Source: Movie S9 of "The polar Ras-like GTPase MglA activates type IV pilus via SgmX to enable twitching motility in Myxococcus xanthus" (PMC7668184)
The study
The authors label the major pilin, PilA, in living cells of the rod-shaped soil bacterium Myxococcus xanthus, and ask how the type IV pilus machines at the cell poles, which drive twitching motility, are controlled. They compare the wild type with several mutants.

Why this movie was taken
It shows a strain deleted for pilB, which encodes a cytoplasmic motor ATPase of the pilus machine, for comparison with other strains. The cell (strain RM392) makes normal PilA plus a variant, PilA-D71C, carrying an added cysteine. A cysteine-reactive Alexa Fluor 488 dye added outside the cell labels this variant, so brightness reports labelled pilin, whether in the cell envelope or in filaments. Cells sit on carboxymethylcellulose-coated glass in a microfluidic channel, after the excess dye is washed away. Single greyscale panel, TIRF microscopy, one image every 2 s for about 2 min; the clock in the frame is in seconds. Scale bar 2 µm.

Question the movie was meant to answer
How is labelled pilin distributed in a cell without PilB, and does anything about it, or about the cell's position, change over time?

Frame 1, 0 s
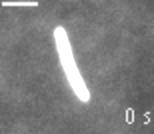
This Myxococcus xanthus cell carries label from pole to pole, yet no filament can be seen leaving either pole. In other work on type IV pili, PilA waits in the inner membrane with its globular domain in the periplasm. The extension motor PilB then powers its addition to the base of a filament, which passes out through the PilQ secretin at the pole. The motor PilT reverses this, returning subunits to the membrane, and when the tip is attached, retraction drags the cell forward.

Deleting pilB removes the extension step, so the movie probes whether pilin stays in the envelope, and whether the cell can move without pili to pull on.

The gently curved cell, about 4.5 µm long, is labelled along its whole length, which fits PilA held unpolymerized in the envelope. The display is saturated, so it shows neither how much pilin there is nor whether it is even, and polar clusters or short pilus stubs could be hidden. If the signal is that pool, the dye probably crossed the outer membrane to reach it, since retracted pili should not be a source here; some off-target labelling of other cysteines cannot be excluded. The mottled surroundings could mask a very faint fibre. One frame cannot show whether the cell moves.

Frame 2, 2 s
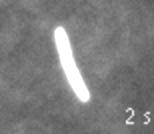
The cell neither extends a visible pilus nor shifts its position over these 2 s, as expected if its pilus machines cannot add pilin without PilB. Both poles keep their places, no filament leaves either one, and labelled pilin still fills the outline from end to end. The faint changes around the cell do not connect to a pole or form a fibre.

The two negatives carry different weight. In other bacteria, type IV pili grow and shorten at several tenths of a micrometre to about a micrometre per second, so one assembling in this interval could already be visible, though even wild-type cells pause between pili. Twitching M. xanthus cells typically cover only micrometres per minute, so staying put for 2 s says little yet about motility. Because the cell body is saturated, pilin could also be moving within the envelope without showing.

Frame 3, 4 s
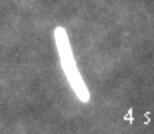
The pilB-deleted cell stays in place, and still no labelled pilus emerges, now over two consecutive 2 s intervals. Both poles hold their positions, and the faint haze beside one pole is diffuse and no stronger than the flicker elsewhere, so it does not indicate a filament. The slight difference in the mid-cell outline is equally small and not evidence of bending.

The stillness does say something about attachment. A cell held at only one end would probably wobble at its free pole, yet neither pole swings here. The cell therefore probably rests against the coated surface at more than one place along its body, held by contacts that need no visible pili. The bright outline cannot settle this, because saturation would hide some loss of signal where the body lifts out of the thin layer that TIRF illuminates. Four seconds is still too short to judge motility, and modest pilin loss or redistribution would also be hidden.

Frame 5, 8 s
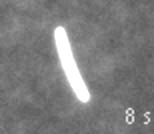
[clock 8 s] The pilB-deleted cell neither moves nor puts out a visible pilus between 4 and 8 s: both poles stay where they were, and labelled pilin still fills the body from end to end. The slight mid-cell irregularity at 4 s has smoothed out with no lasting change in curvature, which supports reading it as flicker rather than bending.

The PilT retraction motor should still be present, since only pilB is deleted, but without an extended, attached filament it would have nothing to pull on. That probably explains the absence of pilus-driven jerks, though 8 s is still short for a slow twitcher, and a wild-type cell could also sit still this long. The steady brightness shows no gross loss of pilin, while saturation still hides smaller changes.

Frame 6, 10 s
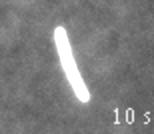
The pilB-deleted cell stays inactive from 8 to 10 s: neither pole advances, no labelled pilus appears, and pilin still fills the body from end to end. The slight roughness at the edge of one pole is as small as earlier flicker and does not continue into a filament, so it is not evidence of a pilus stub.

The stillness also bears on the cell's other means of movement. M. xanthus can glide using Agl–Glt complexes along the cell body, which need no pili. In other work gliding cells cover a few micrometres per minute, so steady gliding over these 10 s could have produced a shift of a few tenths of a micrometre, and none is evident. Gliding is therefore probably idle, unsupported on this coating or absent from this strain, and immobility alone cannot be credited to the loss of PilB.

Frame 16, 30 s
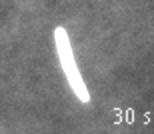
The pilB-deleted cell still shows no pilus-driven activity. Over these 20 s both poles keep their places, the curvature is unchanged, and no labelled filament persists at either end. The faint fringe below one pole at 28 s is no stronger than the mottling around the cell, so it does not count as extension. The negative is stronger now: a cell travelling at 2 µm per minute would have moved about 0.7 µm since 10 s. In a wild-type cell of the same study, pili come and go at one pole and change visibly between 2 s images, though another goes tens of seconds without a clear filament.

Labelled pilin still spans the body, and its outline covers the same area as at 10 s, within about 1%. The lower pole looks slightly slimmer, but by no more than its usual frame-to-frame flicker, so this indicates neither bleaching nor pilin loss. Saturation hides the interior. Without a visible filament, nothing suggests that pilin has left the envelope to build pili.

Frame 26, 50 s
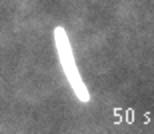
The pilB-deleted cell remains stuck in the same state: no labelled filament is visible at either pole, and it has not travelled. Any shift of its ends is only a few hundredths of a micrometre, no more than frame-to-frame jitter, whereas steady movement at 2 µm per minute since the start would have carried it about 1.7 µm.

In other bacteria, a pilus can extend and retract within several seconds to tens of seconds, so continued absence fits a block at assembly. A pause is not excluded: a wild-type cell in this study also goes about 50 s without a clear filament as activity passes from one pole to the other. That cell keeps creeping forward meanwhile, perhaps by gliding or on pili too short to see. Here both filaments and movement are missing.

The labelled outline keeps its area within flicker, so there is no sign of large pilin loss. This is consistent with a pool retained in the envelope, though saturation hides the interior and any gradual loss or redistribution there.

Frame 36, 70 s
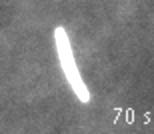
The pilB-deleted cell remains without visible pili and in place through 70 s. Both poles and the body curve hold their positions, whereas steady travel at 2 µm per minute since the start would have carried the cell about 2.3 µm, half its length. The diffuse haze near the lower pole never sharpens into a filament.

The pilus machines may still be in place even so. In other work, electron cryotomography showed that M. xanthus cells lacking PilB still build the basal complex, including its short stem and plug, which consist of PilA, minor pilins and PilY1 and probably prime assembly (PMC7541494). Here such machines would be waiting for the motor that lengthens the stem with more PilA, though this movie cannot resolve them.

Labelled pilin still fills the outline, which narrows and recovers only within the usual flicker. The signal shows no large loss, but saturation could conceal gradual bleaching or modest pilin loss.

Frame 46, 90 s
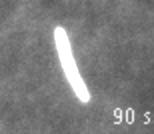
The pilB-deleted cell is still inactive at both ends: no labelled filament persists at either pole, and the poles and body curve have not moved beyond frame-to-frame jitter. Steady travel at 2 µm per minute would by now have carried it about 3 µm, roughly two-thirds of its length. The faint haze beside the lower pole comes and goes without forming a fibre.

The silence of both poles is informative. In other work, wild-type M. xanthus assembles pili at its leading pole, where the polarity GTPase MglA and its partner SgmX recruit PilB (PMC11580455), and the active pole switches when the cell reverses. A quiet lagging pole would be normal, but here neither end shows pili, as expected if either pole needs PilB to polymerize PilA. A long wild-type pause is still possible in a single cell.

Labelled pilin still fills the body, with no large loss; saturation continues to hide smaller changes.

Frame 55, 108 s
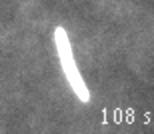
The pilB-deleted cell stays in the same state from 90 to 108 s: no labelled filament persists at either pole, and the poles and curvature hold their places. Steady travel at 2 µm per minute since the start would have moved it about 3.6 µm, four-fifths of its own length. Labelled pilin still fills the body, and the slightly narrower outline is within the usual flicker, so it is not evidence of pilin loss.

Losing PilB may also alter how the cell holds the surface. In other work, M. xanthus pilB mutants lack normal exopolysaccharide, and the motor itself passes a signal from the pilus toward the Dif pathway: a PilB variant that cannot assemble pili still supports exopolysaccharide production (PMC5544727). Cells without exopolysaccharide adhere less strongly to polystyrene (PMC4731782). This cell nevertheless stays settled on the carboxymethylcellulose, so its hold probably depends little on pili or abundant exopolysaccharide, though neither exopolysaccharide nor the contacts are labelled here.

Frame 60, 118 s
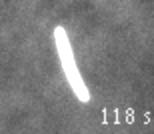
The pilB-deleted cell stays in place to 118 s without a visible pilus. Both poles and the body curve shift no more than frame-to-frame jitter, and the faint haze beside the lower pole does not become a filament. Steady travel at 2 µm per minute, about the speed of a slow wild-type cell in this study, would by now have carried it about 3.9 µm, nearly one body length.

Labelled pilin still fills the outline, as expected if pilin made and inserted without PilB stays in the envelope because nothing polymerizes it. In Pseudomonas aeruginosa, inner-membrane pilin binds the PilS sensor kinase and so regulates its own expression (PMC6058289); M. xanthus also has PilS and PilR, but two minutes of saturated signal cannot reveal such feedback.

Wild-type cells of the same study do put out labelled pili and move, which supports the contrast with this mutant. Attributing the missing pili to PilB loss still needs more cells, and restoring pilB.

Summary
Type IV pili normally let *Myxococcus xanthus* twitch: PilB drives pilin from the inner membrane into a filament at the pole, and PilT withdraws it, pulling the cell forward once the tip has attached. This cell lacks PilB, and it behaves as expected if extension is blocked. At 0 s labelled pilin fills the body from pole to pole, and no filament is resolved at either end. Between 2 and 10 s the poles stay still. A faint fringe near the lower pole at 28 s and its slightly slim look at 30 s are both within the usual flicker, so neither shows pilus growth or pilin loss. Through 70, 90 and 118 s the poles and curvature keep their places to within about 0.04 µm. Wild-type cells of the same study, by contrast, put out labelled pili and travel at about 2 to 8 µm per minute, which would be 4 µm or more over this movie. Pilin probably stays in the envelope because nothing polymerizes it, leaving PilT no filament to pull on.

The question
Labelled pilin spans the whole cell body, with no visible filament at either pole, and neither this pattern nor the cell's position changes detectably over 118 s. The movie answers clearly for position. It answers well for visible pili: a filament half a micrometre long and about a fifth as bright as the displayed cell body would stand out at either pole, and the wild-type filaments measured here were about that bright or brighter, relative to their cell. Fainter or shorter pili could be missed. It answers only partly for pilin distribution, because the saturated body hides polar clusters, diffusion, gradual bleaching and modest loss. One cell cannot show that losing PilB is the cause; a wild-type cell also goes about 50 s without a clear filament, although it keeps moving.

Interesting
1. Pilin is labelled along the body although no pilus is seen. The dye may cross the outer membrane to reach periplasmic PilA, rather than label pili that later retract. I am moderately sure; binding to other cysteines is possible. Label a pilB mutant carrying only cysteine-free PilA, at non-saturating exposure, and bleach one pole to test pilin mobility.

2. The cell neither glides nor swings at its poles. Agl–Glt gliding, which needs no pili, may be idle or unsupported on this coating: in a single-cell pilus assay elsewhere, cells lacking PilA did not move although they could still glide on firm agar (PMC7519303). The stillness is certain; the cause is not. Image AglZ, with and without a gliding mutation, and test adhesion under flow.

3. The cell hardly dims. The unsaturated glow around it stays level and its saturated area shrinks by only about 2%, while a comparable cell lacking SgmX, also without visible pili or travel, loses about 15% and a wild-type cell fades visibly. The background grain here grows by about 14%, so the display may have been rescaled to offset bleaching. I have low confidence in that. Compare raw camera counts from all strains, taken at one exposure.

